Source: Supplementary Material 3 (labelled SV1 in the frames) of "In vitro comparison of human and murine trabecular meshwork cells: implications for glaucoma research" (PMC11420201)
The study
The authors isolate primary cells from the trabecular meshwork (TM), the eye's fluid outflow tissue, of humans and mice, and compare them in culture, untreated or exposed to TGFB2 or dexamethasone.

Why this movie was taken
It documents the primary mouse culture. Strips of cornea with attached pigmented TM from C57BL/6J mice were placed in a culture well in medium with 10% serum; filming began 1 week after preparation. No drug treatment or fluorescent marker is mentioned for this movie. Two panels show the same field: left looks like phase contrast, right like bright field, where dark material stands out (the modes are not labelled). Labels mark two pieces of "TM/Cornea stripe" and, with arrows, "pigment released due preparation". The printed clock runs from 0:00 to 71:45, read as hours:minutes (units not printed; about 15 min per frame inferred). Scale bar 1000 µm.

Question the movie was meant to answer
How do the cells near the explanted strips behave over time, and what, if anything, happens to the loose pigment around them?

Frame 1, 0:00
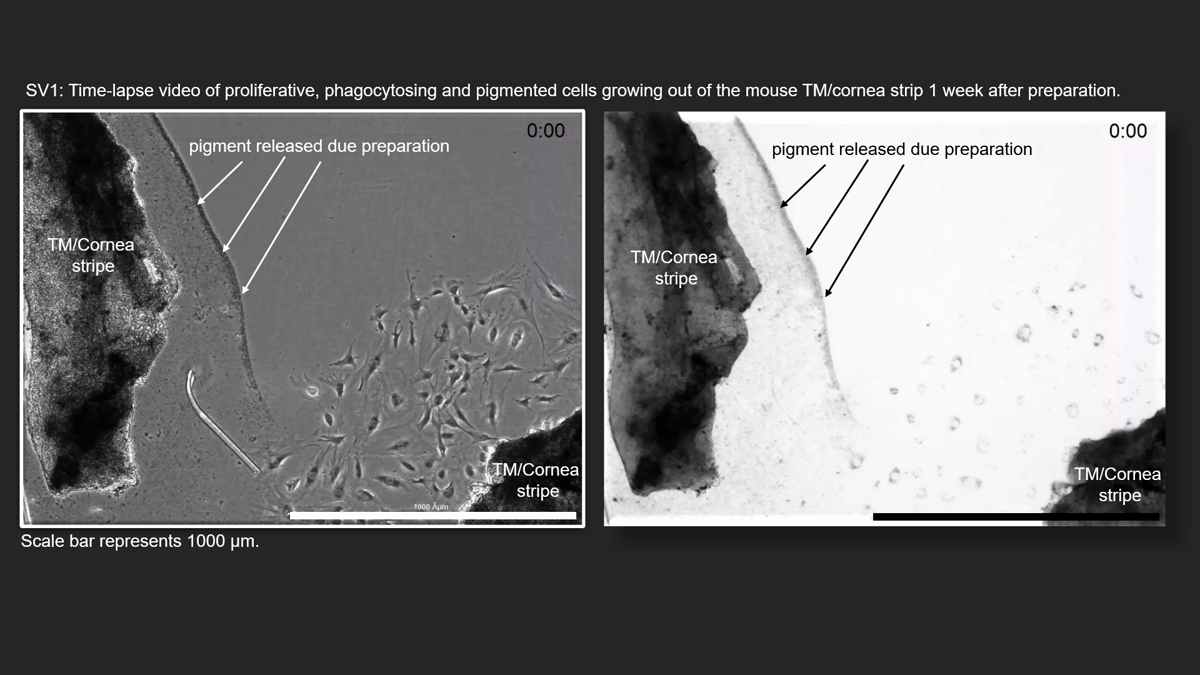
The trabecular meshwork is the eye's drainage filter: its cells cover collagen and elastin beams through which aqueous humour leaves, remodel that matrix, and engulf debris, including melanin granules shed from the iris and ciliary body. Here, strips of mouse cornea with attached meshwork act as explants. In serum-rich medium, cells can leave the tissue, crawl onto the plastic and divide, and granules spilled in dissection give them something to eat.

After a week, one explant has apparently seeded an outgrowth: spindle-shaped and stellate cells with long processes spread around the smaller strip, still sparse enough to leave bare plastic between them. The larger strip has few obvious cells beside it and is bordered instead by a fine carpet of loose pigment with a sharp edge. That edge frays where the outermost cells reach it, perhaps because they have begun clearing it, though uneven settling would look similar.

Many cells already carry dark material in bright field, often as a ring around a pale centre, probably melanin packed around the nucleus. One frame cannot tell whether they swallowed it or brought it from the tissue, nor exclude corneal stromal cells, macrophages or melanocytes among them. The test is whether granules disappear where cells advance while those cells darken.

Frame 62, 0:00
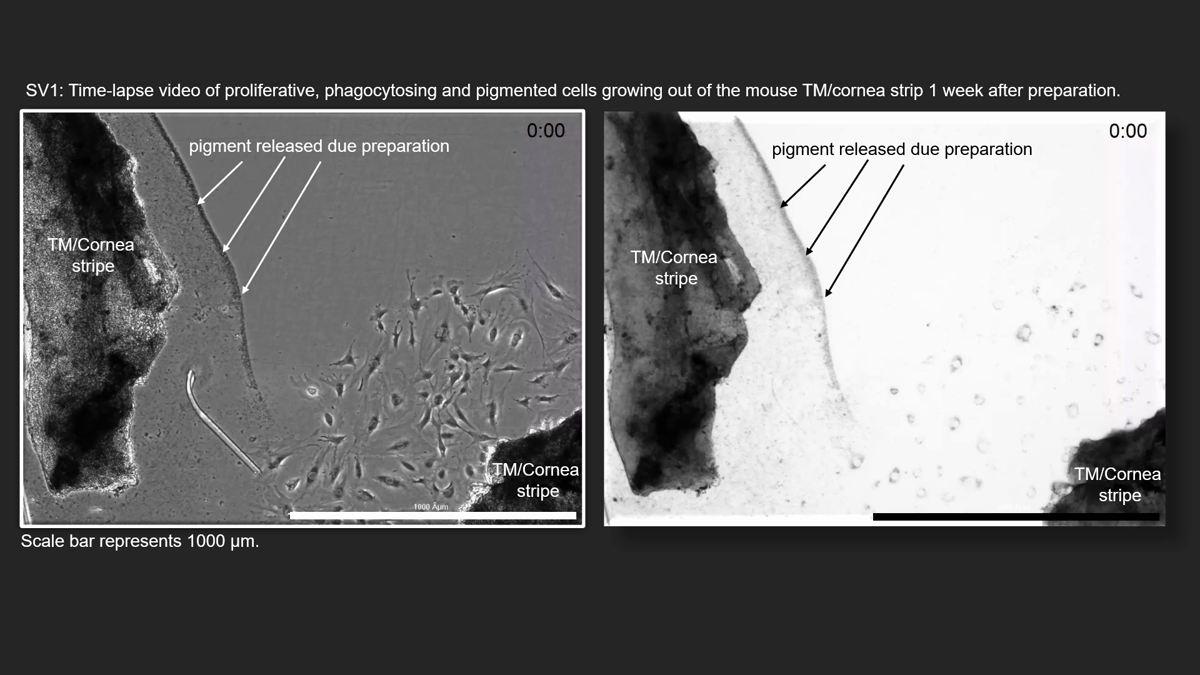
The culture has not moved on: the printed clock still reads 0:00, and every cell, process and pigment edge sits where it was. This is the opening view held still, so the lack of movement says nothing about how motile or hungry the cells are.

It does fix the baseline. The outgrowth's leading cells stand just at the frayed lower end of the pigment border, some with long processes reaching into it, while the upper border, which no cell has reached, is still sharp and dense. One cell at the front is rounded and bright in phase contrast, which could mean it is preparing to divide, loosely attached or dying; only later frames can say. A few coarse clumps also lie within the carpet near the larger strip, either aggregated granules or perhaps isolated cells already gathering them.

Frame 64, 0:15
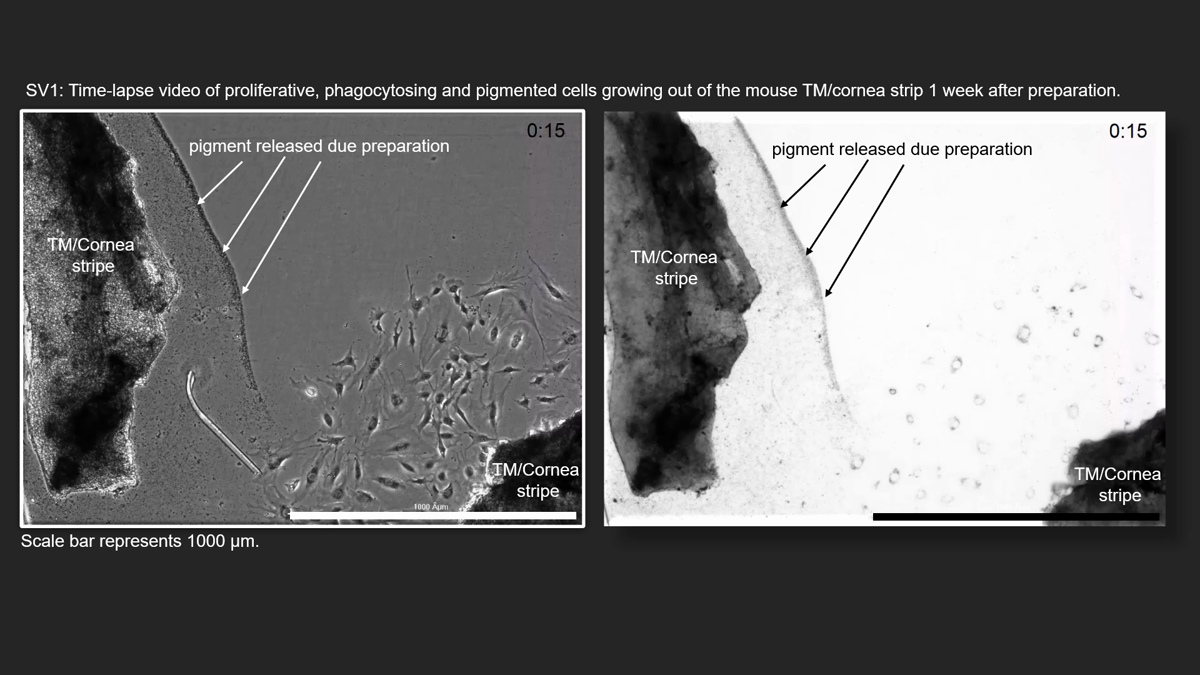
The cells are now live but have barely travelled: in the first 15 minutes they change shape at their margins while their bodies stay within about a cell width of where they began. At the upper front of the outgrowth, a stellate cell appears to gather its processes into a broader fan, and a neighbour nearer the pigment redraws its arms. These small changes fit cells probing the plastic with actin-driven protrusions before the body follows. Many mesenchymal cells crawl at roughly 10 to 30 µm per hour, so little displacement is expected in one step.

The rounded, bright cell at the front is still rounded, without having split or flattened. Division remains possible, since mitotic rounding often lasts half an hour or more, but so do loose attachment and death. The pigment border has not visibly receded and the dark rings in the cells look unchanged, so there is no evidence of uptake yet.

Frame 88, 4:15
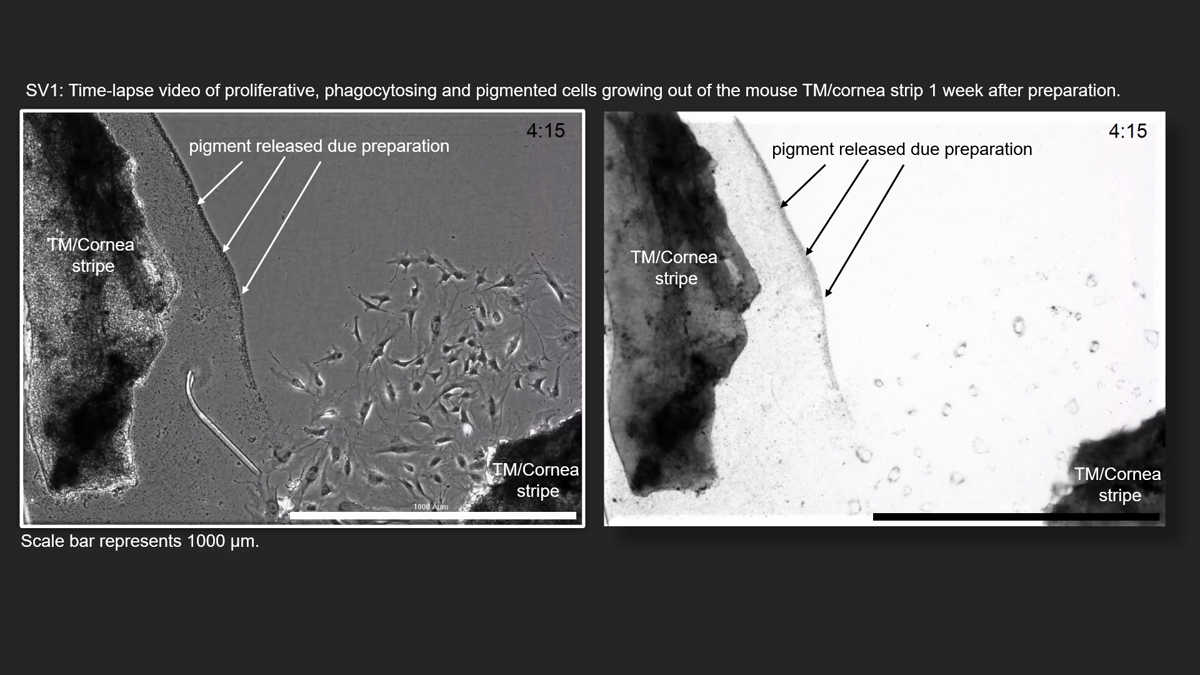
The outgrowth is now migrating and dividing, and not all its cells behave alike. Small, angular cells at its upper edge have crawled into bare plastic, some covering roughly 100 µm in four hours, probably by pulling the rear in behind a spread front. Larger cells with dark perinuclear rings mostly stay put, merely reshaping. The pioneers show little dark material in bright field, so pigment load and motility may mark different states or cell types.

Division is visible directly. At the upper edge a stellate cell became a bright sphere at 1:00, kept its long process as an anchor, and by 1:45 was two flat cells moving apart. Several cells in the crowded middle rounded between 0:30 and 2:45 and flattened within about 45 minutes, some of them as pairs. The rounded front cell behaved differently: it lengthened and re-spread over about three hours as one cell, so its brightness reflected poor spreading rather than mitosis or death. A cell just below it is now bright and elongated with a single body, probably thickened in the same way.

The pigment border has not retreated, so movement has begun before any visible clearing.

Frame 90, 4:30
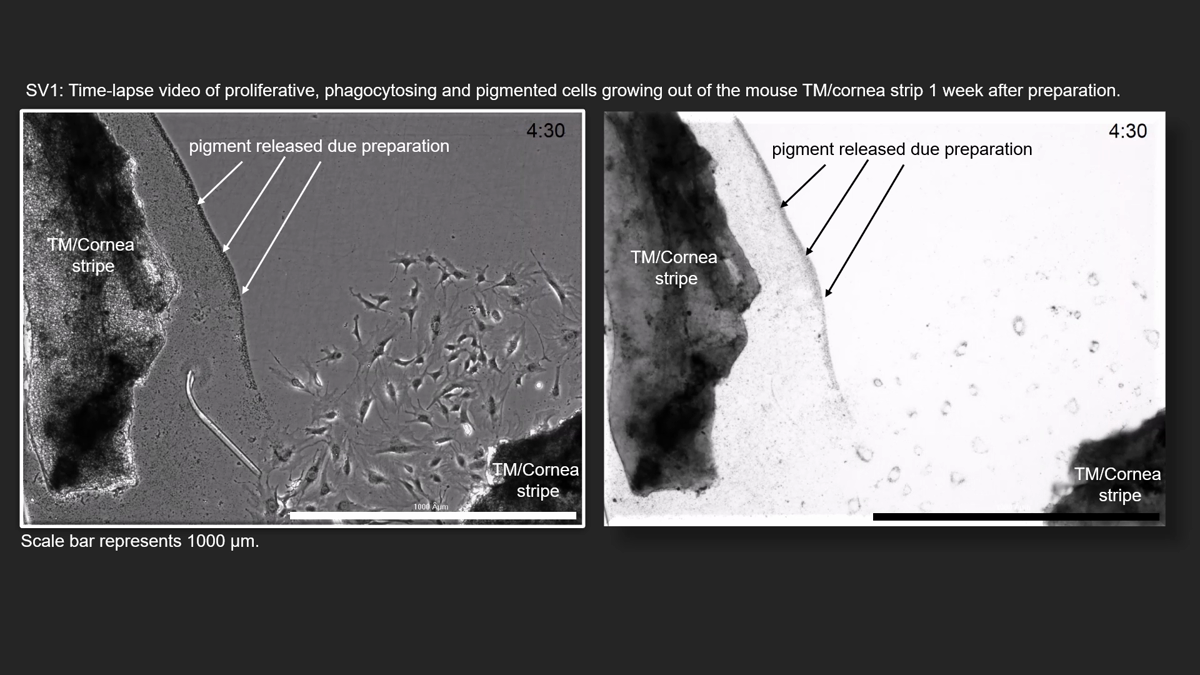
A cell in the outgrowth above the smaller strip has rounded up within a single 15-minute step. It was a flat, stellate cell and is now a bright sphere in phase contrast. Speed like this fits entry into mitosis, when cells dismantle most adhesions, stiffen the actomyosin cortex and swell, and it matches how the cells that split in the preceding hours began; detachment or early death would look the same at first. In bright field it becomes a compact dark spot. Its thicker body bends more light, so this need not mean it has taken up pigment.

Two other cells were bright a step earlier. The one below the front has flattened again with one body and no sister, so it had thickened for a while rather than divided. The one beside the smaller strip has lengthened from a ball, as a cell in late division might, but two daughters cannot be resolved.

The pioneers have hardly advanced, and the pigment border is unchanged.

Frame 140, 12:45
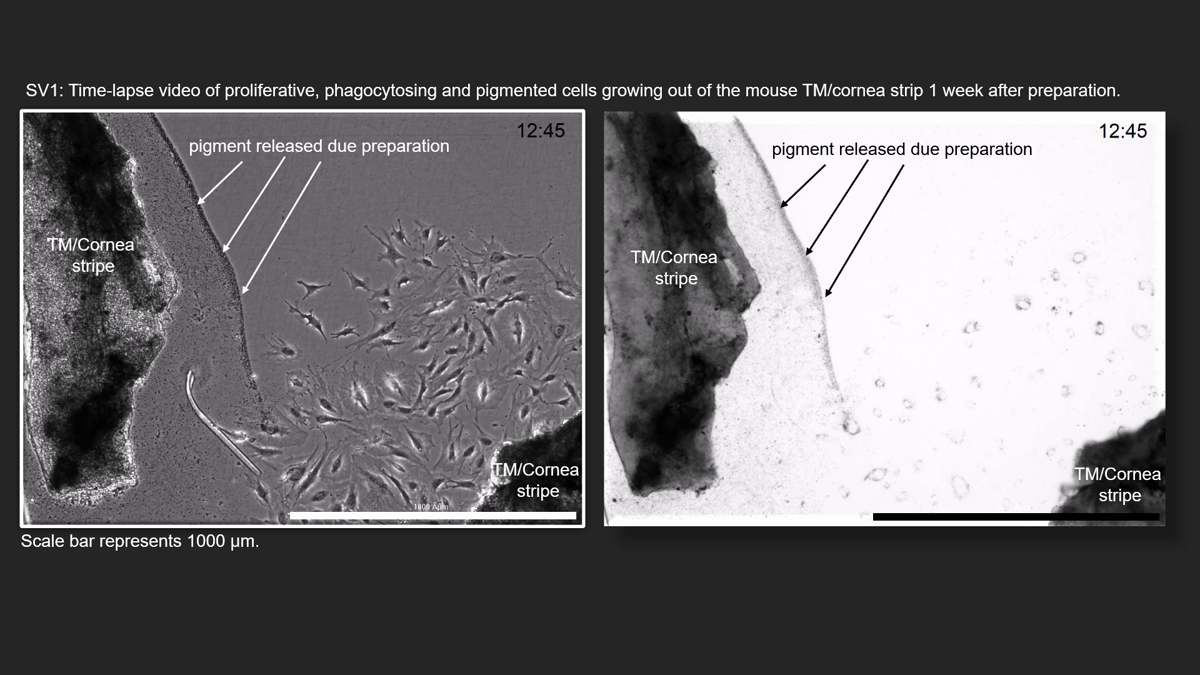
The outgrowth is expanding and filling in through both migration and division. Over eight hours its small, angular pioneers have crossed bare plastic on the side facing the pigment, with the outermost keeping up roughly 25 µm per hour for about 200 µm. Its upper edge has advanced about 100 µm. The cell that rounded at 4:30 became two-lobed and by about 5:45 was two flat sisters lying side by side, so rounding there was mitosis. At the upper edge two neighbours rounded in turn from 8:15 to 9:00, and a group of three cells became four by 9:45. Several large cells nearer the smaller strip have barely moved but now have thick, bright bodies with radiating fibres, perhaps because they anchor and contract rather than crawl.

Clearing has started at the carpet's frayed lower end. A dark cell has crawled up into it, and the granules just ahead of it have thinned by roughly a fifth to two fifths since 8:00 or so, while carpet that no cell has reached is unchanged. Over the same time the pigment carried by this cell has risen to nearly twice its starting amount, whereas pigmented cells in the middle of the outgrowth have not darkened. Uptake, or granules sticking to the cell, is therefore likely. The dense border above remains sharp.

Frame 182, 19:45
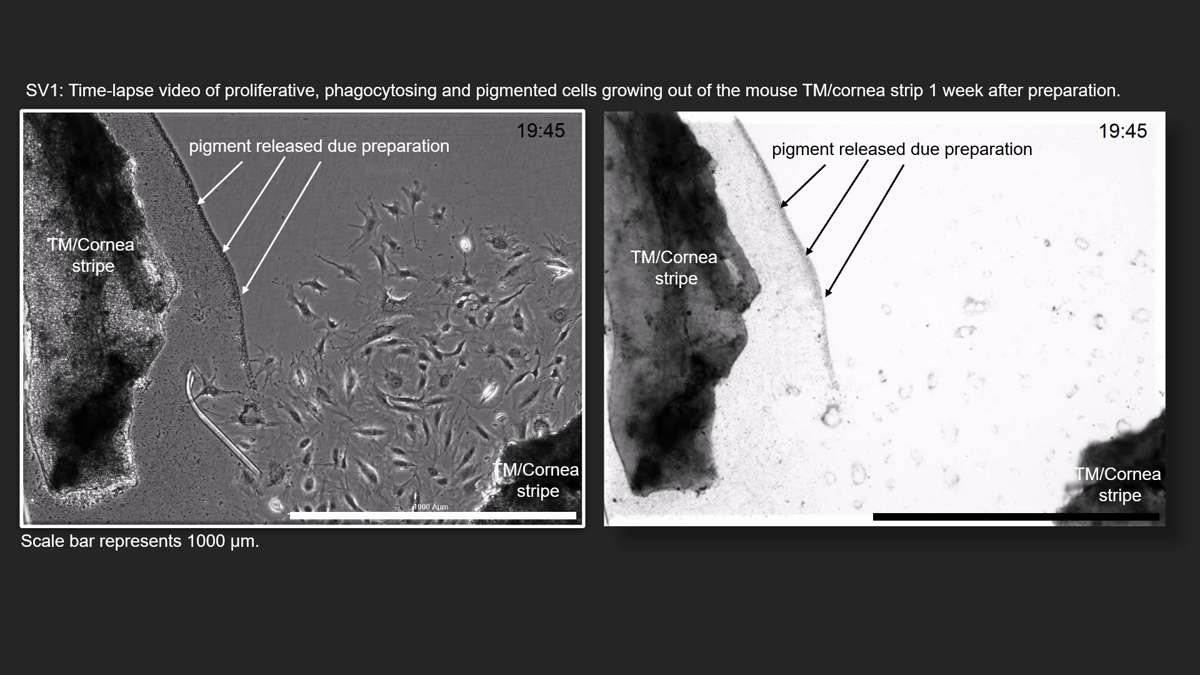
Two cells are now grazing inside the pigment carpet. A slender cell crept about 200 µm in along the fibre at its lower end, rounding briefly on it near 14:15, perhaps using the fibre as a guide; its faint melanin ring has roughly doubled since 16:30. The dark cell at the carpet's tip has spread, shifted inward and formed a larger, darker ring in bright field, and now holds about two and a half times the pigment it had at the start. Respreading could change the ring's size but not raise its total, and pigmented cells away from the carpet kept theirs, so these cells are gaining granules, whether swallowed or stuck on. The dense border above is intact, although a stellate cell beside its lower end has touched it with a thin process since about 18:00.

Division continues: near the upper front, a cell rounded at 14:30, became two-lobed at 15:00 and was two separate flat cells by 16:00. A large, flat, pigmented cell nearby retracted into a bright ball at 14:15 and had spread again by about 16:15 as a granular, pigmented cell. It survived, so this was not damage.

The outgrowth's top advanced roughly 100 µm, while the small pioneers nearest the pigment wandered without closing the gap. Spreading into free space explains this better than attraction to pigment.

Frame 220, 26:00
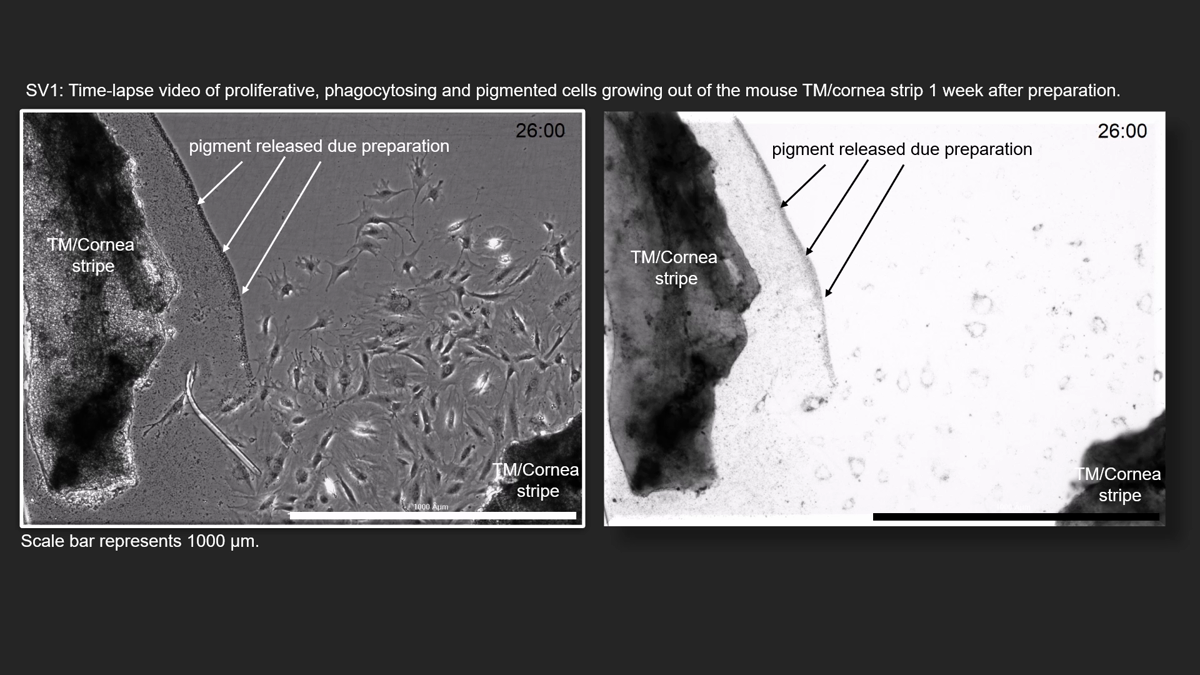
The grazing cells have now cleared the carpet's frayed lower tip. The granule patch below the dense border has lost about four fifths of its darkness since the start, while the border above and carpet farther from cells are unchanged, so drift or settling cannot explain it. The dark cell has crawled about 60 µm further in, and its broad ring has become a smaller, irregular dark patch, yet its total pigment is about three times the starting value and has not fallen. Contraction only rearranged the melanin; the cell has kept what it gathered. Pigmented cells can therefore migrate, while the large pigmented cells in the outgrowth stay put.

The slender cell reached the fibre's upper end, put a process across it by 22:30, and between 23:15 and 26:00 moved over to the side facing the larger strip, where it lies as a spindle in fresh granules.

The outgrowth is also closing on the carpet from the side: the angular pioneers have roughly halved their gap to the still sharp border, though crowding behind them would push them there as well as attraction to pigment would.

At the upper front, one cell rounded around 20:45 and had flattened an hour later, as in mitosis. Its neighbour stayed bright for about six hours before spreading as one cell, too long for a normal division.

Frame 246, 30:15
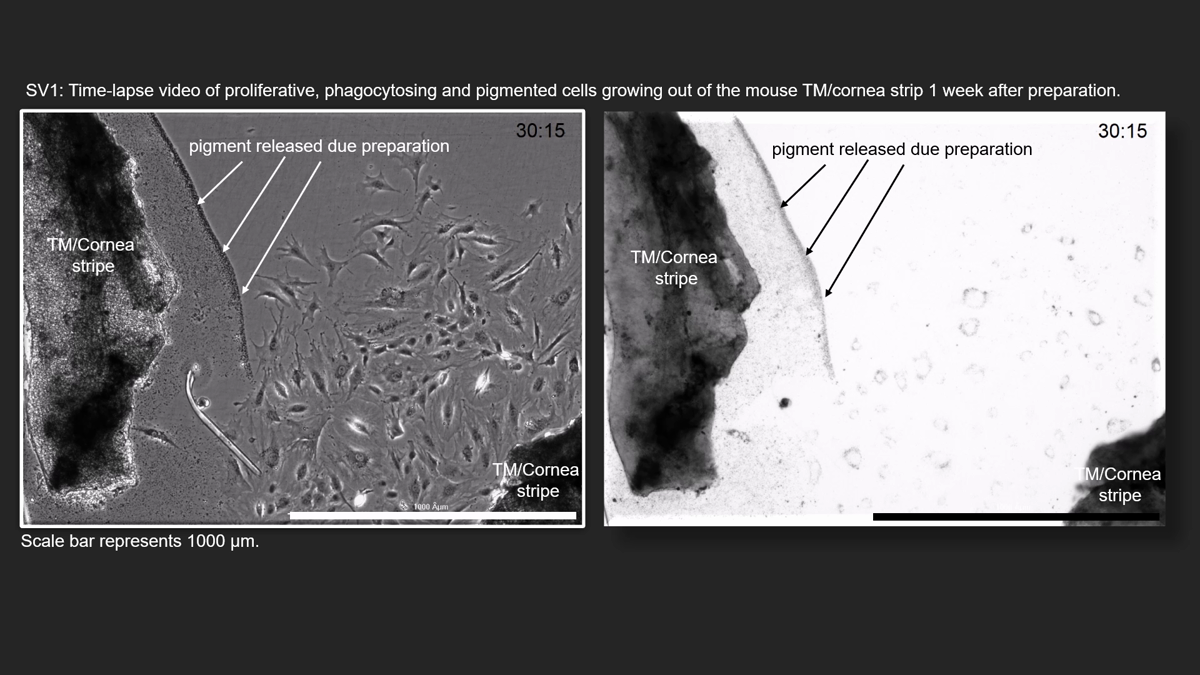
The two grazing cells have opened a clear band through the carpet. Below the dense border's lower end, the area on that side of the fibre is now almost free of granules, and the slender cell, which has left the fibre, has cleared a track behind it almost to the larger strip. It carries about three times the pigment it had at 16:30. Cells thus remove granules where they travel, and darken as they do so.

The dark cell crawled about 120 µm farther toward the larger strip and lies beside the fibre. It was still a ring at 29:45 and is now a compact dark ball. Rounding gathers and darkens its melanin, so the blackness is not a sudden meal; speed like this favours mitosis, though detachment and early death fit too.

Pioneers have closed most of the remaining gap to the side border, and thin processes touch it. The border stays dense and sharp there, so contact alone has not yet cleared it.

At the upper front, two cells rounded around 27:15 to 27:30. The first was two-lobed within 15 minutes and two separate compact cells by 28:30; the second was flat by then, probably also as a pair.

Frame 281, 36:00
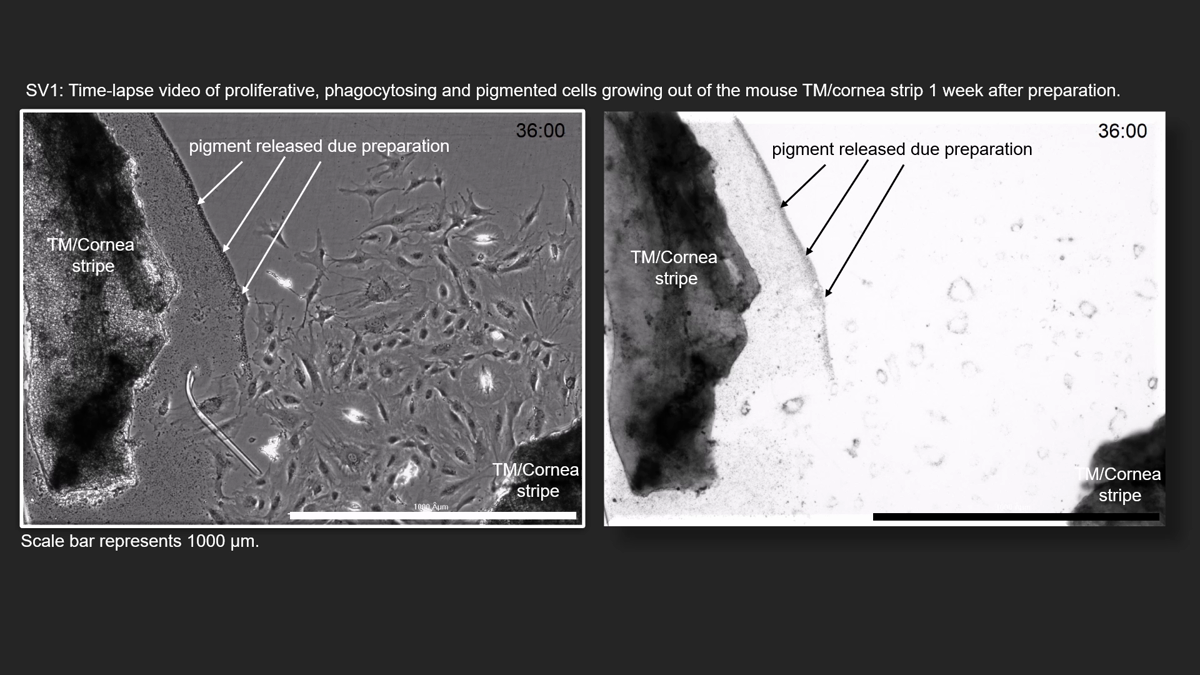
The dark grazer has divided and passed its pigment to both daughters. The ball became two-lobed at 30:30 and by 31:00 was two cells, a larger one with a broad ring and a smaller one with a dense crescent. Their combined melanin matched the parent's, so a loaded cell can still divide and shares its cargo, unequally. The larger sister stayed by the fibre; the smaller crossed it and now clears granules on the far side. The slender cell reached the larger strip's margin around 33:00.

At the side border, a small pioneer made contact at 33:00. A narrow pale gap opened in the granule line at that point by 34:00, and its body is now pressed into the line. Elsewhere the line is largely continuous, so clearing there is only starting.

In the outgrowth, a cell near the border rounded at 34:30 and was two daughters by 35:45. At the upper front, a broad, disc-shaped cell with radiating fibres has had a bright, thick centre for most of the time since about 22:00; it is spread, not rounded, and may be contracting strongly. Near the fibre, a large flat cell withdrew its margins at 35:15, leaving a bare patch, and is now bright and ragged, and another cell has brightened near the border; their fate is open. The top edge has barely advanced.

